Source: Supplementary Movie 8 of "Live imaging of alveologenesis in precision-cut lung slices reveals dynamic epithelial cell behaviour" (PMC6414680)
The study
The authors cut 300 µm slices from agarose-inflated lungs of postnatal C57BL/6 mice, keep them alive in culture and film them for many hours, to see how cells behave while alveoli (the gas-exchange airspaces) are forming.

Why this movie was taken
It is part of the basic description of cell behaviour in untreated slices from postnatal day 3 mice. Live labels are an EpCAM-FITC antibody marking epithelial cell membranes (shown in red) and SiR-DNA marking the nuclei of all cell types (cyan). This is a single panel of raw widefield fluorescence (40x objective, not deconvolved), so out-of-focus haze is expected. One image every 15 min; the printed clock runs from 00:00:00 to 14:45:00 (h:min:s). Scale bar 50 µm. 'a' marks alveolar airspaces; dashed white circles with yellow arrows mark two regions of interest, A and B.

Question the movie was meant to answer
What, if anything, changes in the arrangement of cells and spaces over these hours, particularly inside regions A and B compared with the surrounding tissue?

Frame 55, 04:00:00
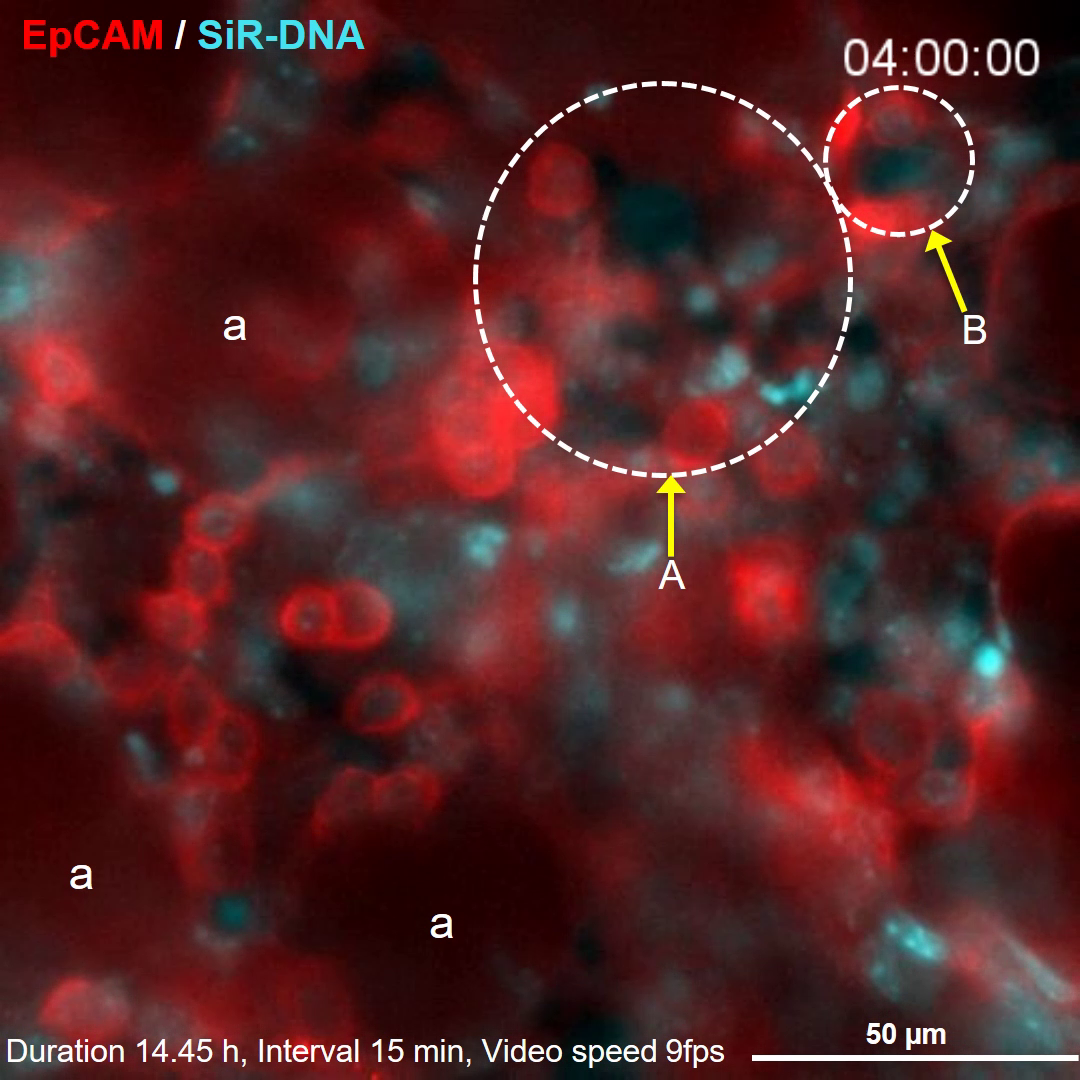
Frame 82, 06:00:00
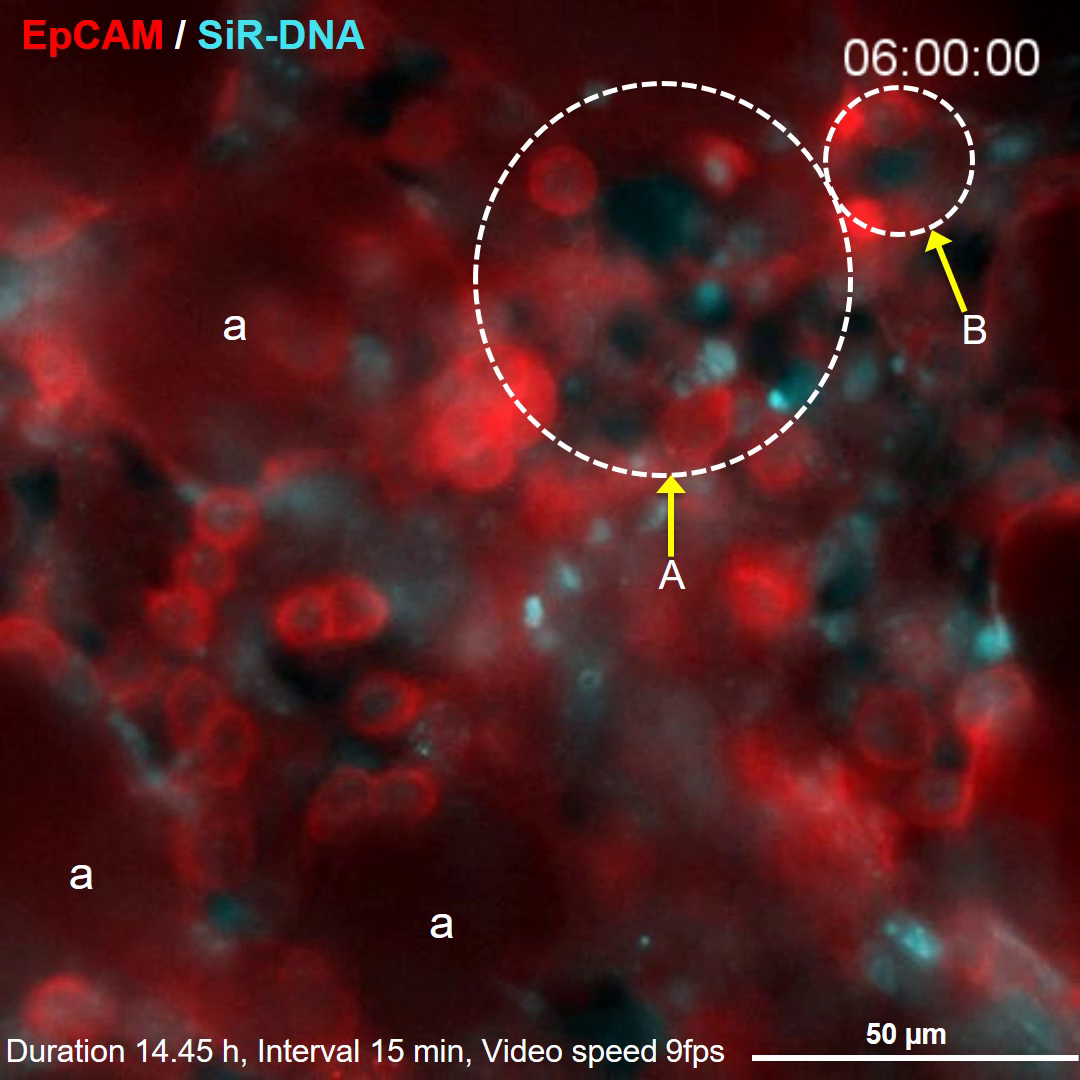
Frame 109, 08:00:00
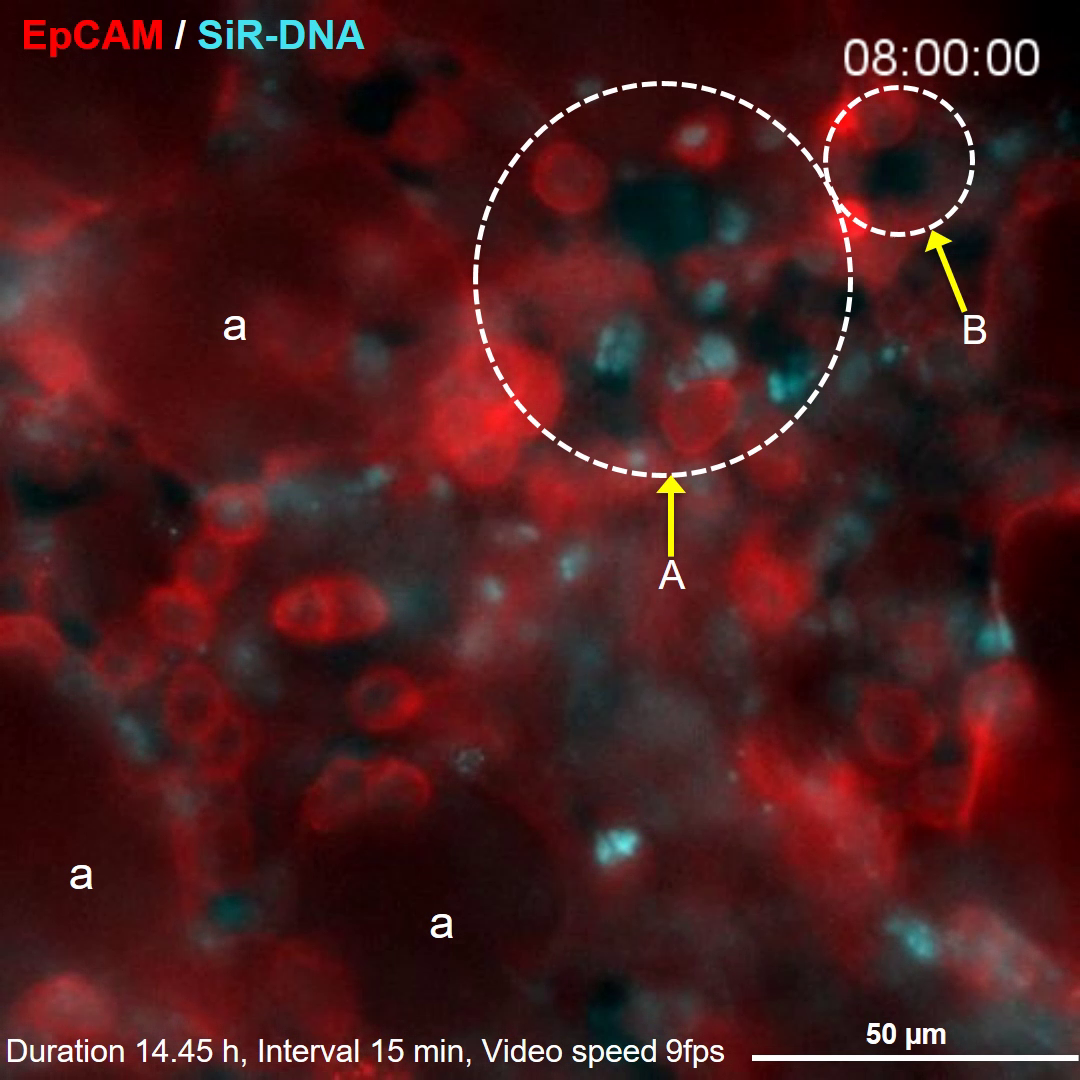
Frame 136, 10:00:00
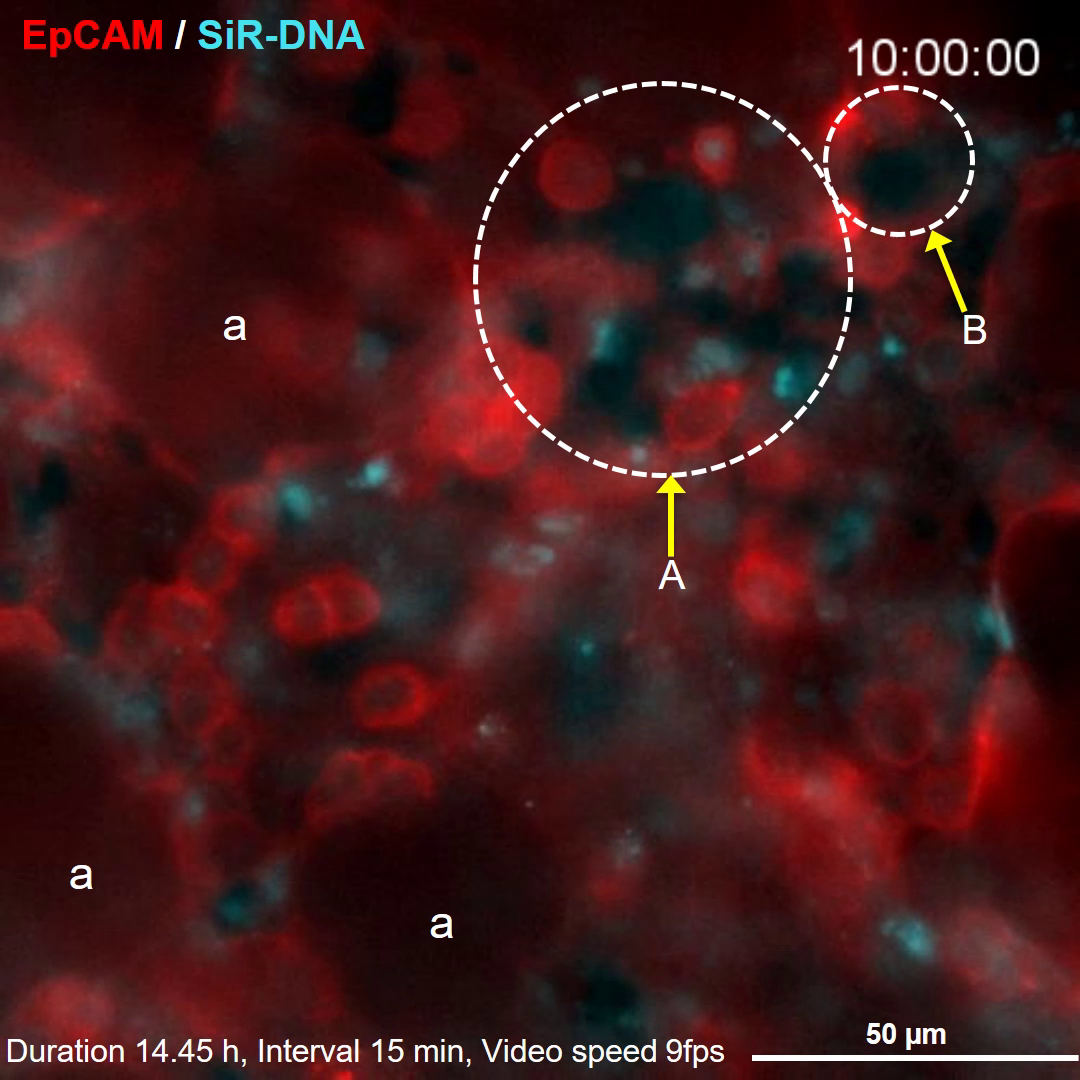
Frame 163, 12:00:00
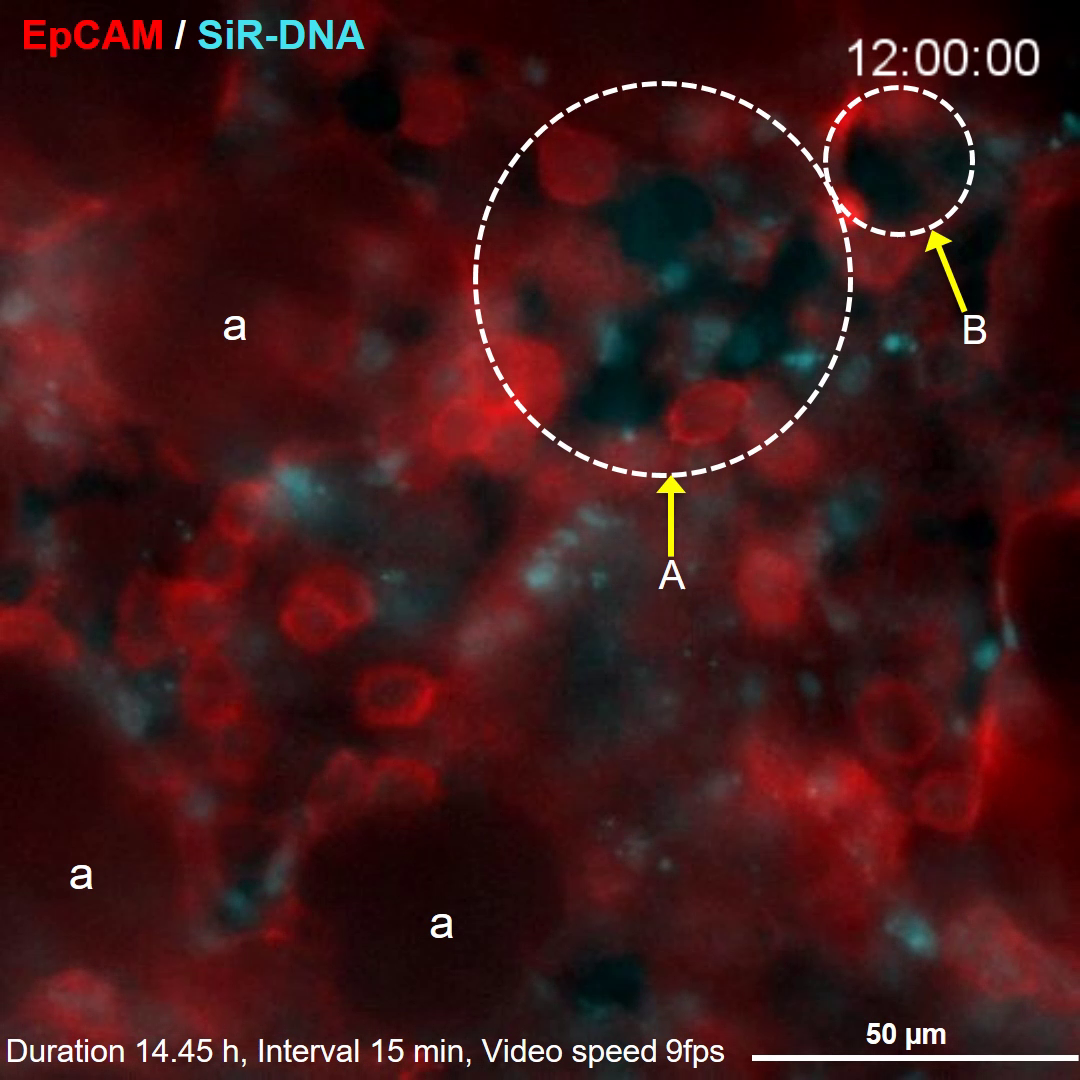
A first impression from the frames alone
The upper 'gap' carries its own smooth SiR-DNA signal and may be a swelling body or DNA-containing fluid rather than an empty space. At the start this patch is black. From about 02:30 to 03:00 it becomes a sharply rounded disc with even SiR-DNA signal, while the narrow tail between it and the EpCAM-positive neighbour stays black. An empty hole seen through the same haze should look similar in both places. The disc then grows from about 12 to 20 µm and keeps this signal until it joins the other spaces. Possible contents are a ballooning EpCAM-negative cell, fluid holding released DNA, or an out-of-focus nucleus below. The first two would change the reading of early alveolus formation. The two-tone appearance is seen; its cause is inferred.

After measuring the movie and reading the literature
A faint DNA-stained body occupied a forming hole
In one slice of newborn mouse lung, one of two spots described as opening airspaces held a faint, round, DNA-stained body, probably a nucleus, from about 2.5 to 5.5 hours; the body then faded while the gap remained.

This is one event in one slice, and the tests that would identify it (z-stack, membrane dye, death or lineage marker) cannot be run on these movies.

The reader's point holds for the early hours. In the raw movie the patch at 3-3.5 h carries SiR-DNA at 41-43 grey levels against 16-18 in the black tail beside it, though both have little EpCAM. The deconvolved version of the same recording, Movie 9, shows a round, mottled body about 11 um across with a definite edge from about 2.5 to 4 h.

Movie 9 also shows a bright, elongated, partly ring-shaped nucleus just above and left of the gap from 0 to 1.5 h. It dims and shifts at 1.75-2.25 h as the round body appears. Total DNA signal is roughly similar before and after (2350 at 1.5 h; 2400-2700 at 2.5-3 h) while area goes from 58 to 90-108 um2. I infer, without proof, that one nucleus enlarged or turned face-on. A signal dip in between, a possible small plane shift and display scaling leave room for a second nucleus. A control on other nuclei failed: only 1 of 21 could be followed, and the known body was missed.

The later part of the claim does not hold. The raw gap reached about 16 um by 4 h and changed little until it merged at about 10 h. From 4.5 h its SiR level is about that of its surroundings, so the cyan tint is largely haze seen where red is missing. In Movie 9 the body hollows and shrinks to a crescent while the gap keeps its size. A faint residue does persist, and the fading is uneven, with a rebound at 4.25-5 h. Part of the early change from black to cyan is a rise in background.

Released DNA in fluid is unlikely in A, because the signal stops at a round border. B held a diffuse patch until 6.5 h that was gone at 7 h; its nature is unknown. Movies 14A and 5A gave no clear repeat, a weak test.

The paper measures A and B as hollows. Fig. 4c shows faint teal inside A without comment. Its live/dead images show some dead cells in P3 slices at 0 and 16 h, so death here is plausible, but I found nothing linking it to hollows. Nuclear swelling in cell death is known, for example in neutrophils.

What remains is modest: an outline drawn as a hollow may, for a few hours, include a nucleus or its remnant.

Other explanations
1. Ordinary nucleus just above or below the plane, blurred over an empty hole: about 20%. For: single plane of a 15-20 um stack; possible small plane shift. Against: definite edge and texture in Movie 9, with an outline close to the EpCAM-free disc. Not excluded without a stack.
2. Haze and display scaling: about 10% for the 2.5-4 h signal, but the main cause of the cyan look from about 5 h. For: rising background and equal gap and ring later. Against early: disc against tail.
3. Fluid holding released DNA: about 5%. For: B's diffuse patch vanishes between 6.5 and 7 h; late residue in the upper hollow. Against: round border that stops short of the adjoining black tail.
4. Neutrophil extracellular-trap type death: within the swelling reading, about 5%. For: partly ring-shaped nucleus, then rounding and dimming. Against: no marker, no extruded web.
5. Whole ballooning cell carrying the dye: low. SiR-DNA should not fill cytoplasm, and SiR area shrinks while the gap does not.

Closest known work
Nearest: PMC6414680 (source, opened). Same hollow, treated as empty space; its DNA-stained contents are not discussed. PMC11949025 (opened at searched passages): live mouse lung slices; alveoli form by clustering and ballooning epithelial outgrowth; no hollowing or cell-death passage returned. PMC5423591 (opened at searched passages): isolated neutrophils, nuclear swelling and decondensation before DNA release; similar nuclear sequence, but induced and cell type known. PMC5962532 and PMC6838147 (abstracts only, not opened): SiR-DNA damage response; oxygen and cell death in lung slices. Left as new: only that this one gap held a DNA-stained body for a few hours.

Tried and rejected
Pure haze or colour illusion: rejected for 2.5-4 h, accepted for later hours. Signal growing with the gap: rejected. Gross defocus: not seen, but a small plane shift is not excluded. Control for enlarging nuclei elsewhere: failed, 1 of 21 tracked, known body not detected; not counted. Specificity of the matching totals: the same run gave 0 of 5 objects at 1.5 h and 0 of 7 at 2.75 h within 2000-3000, but missed the body, so also not counted. Repeat in Movies 14A and 5A: none clear by eye, weak test. First script failed on a missing library.

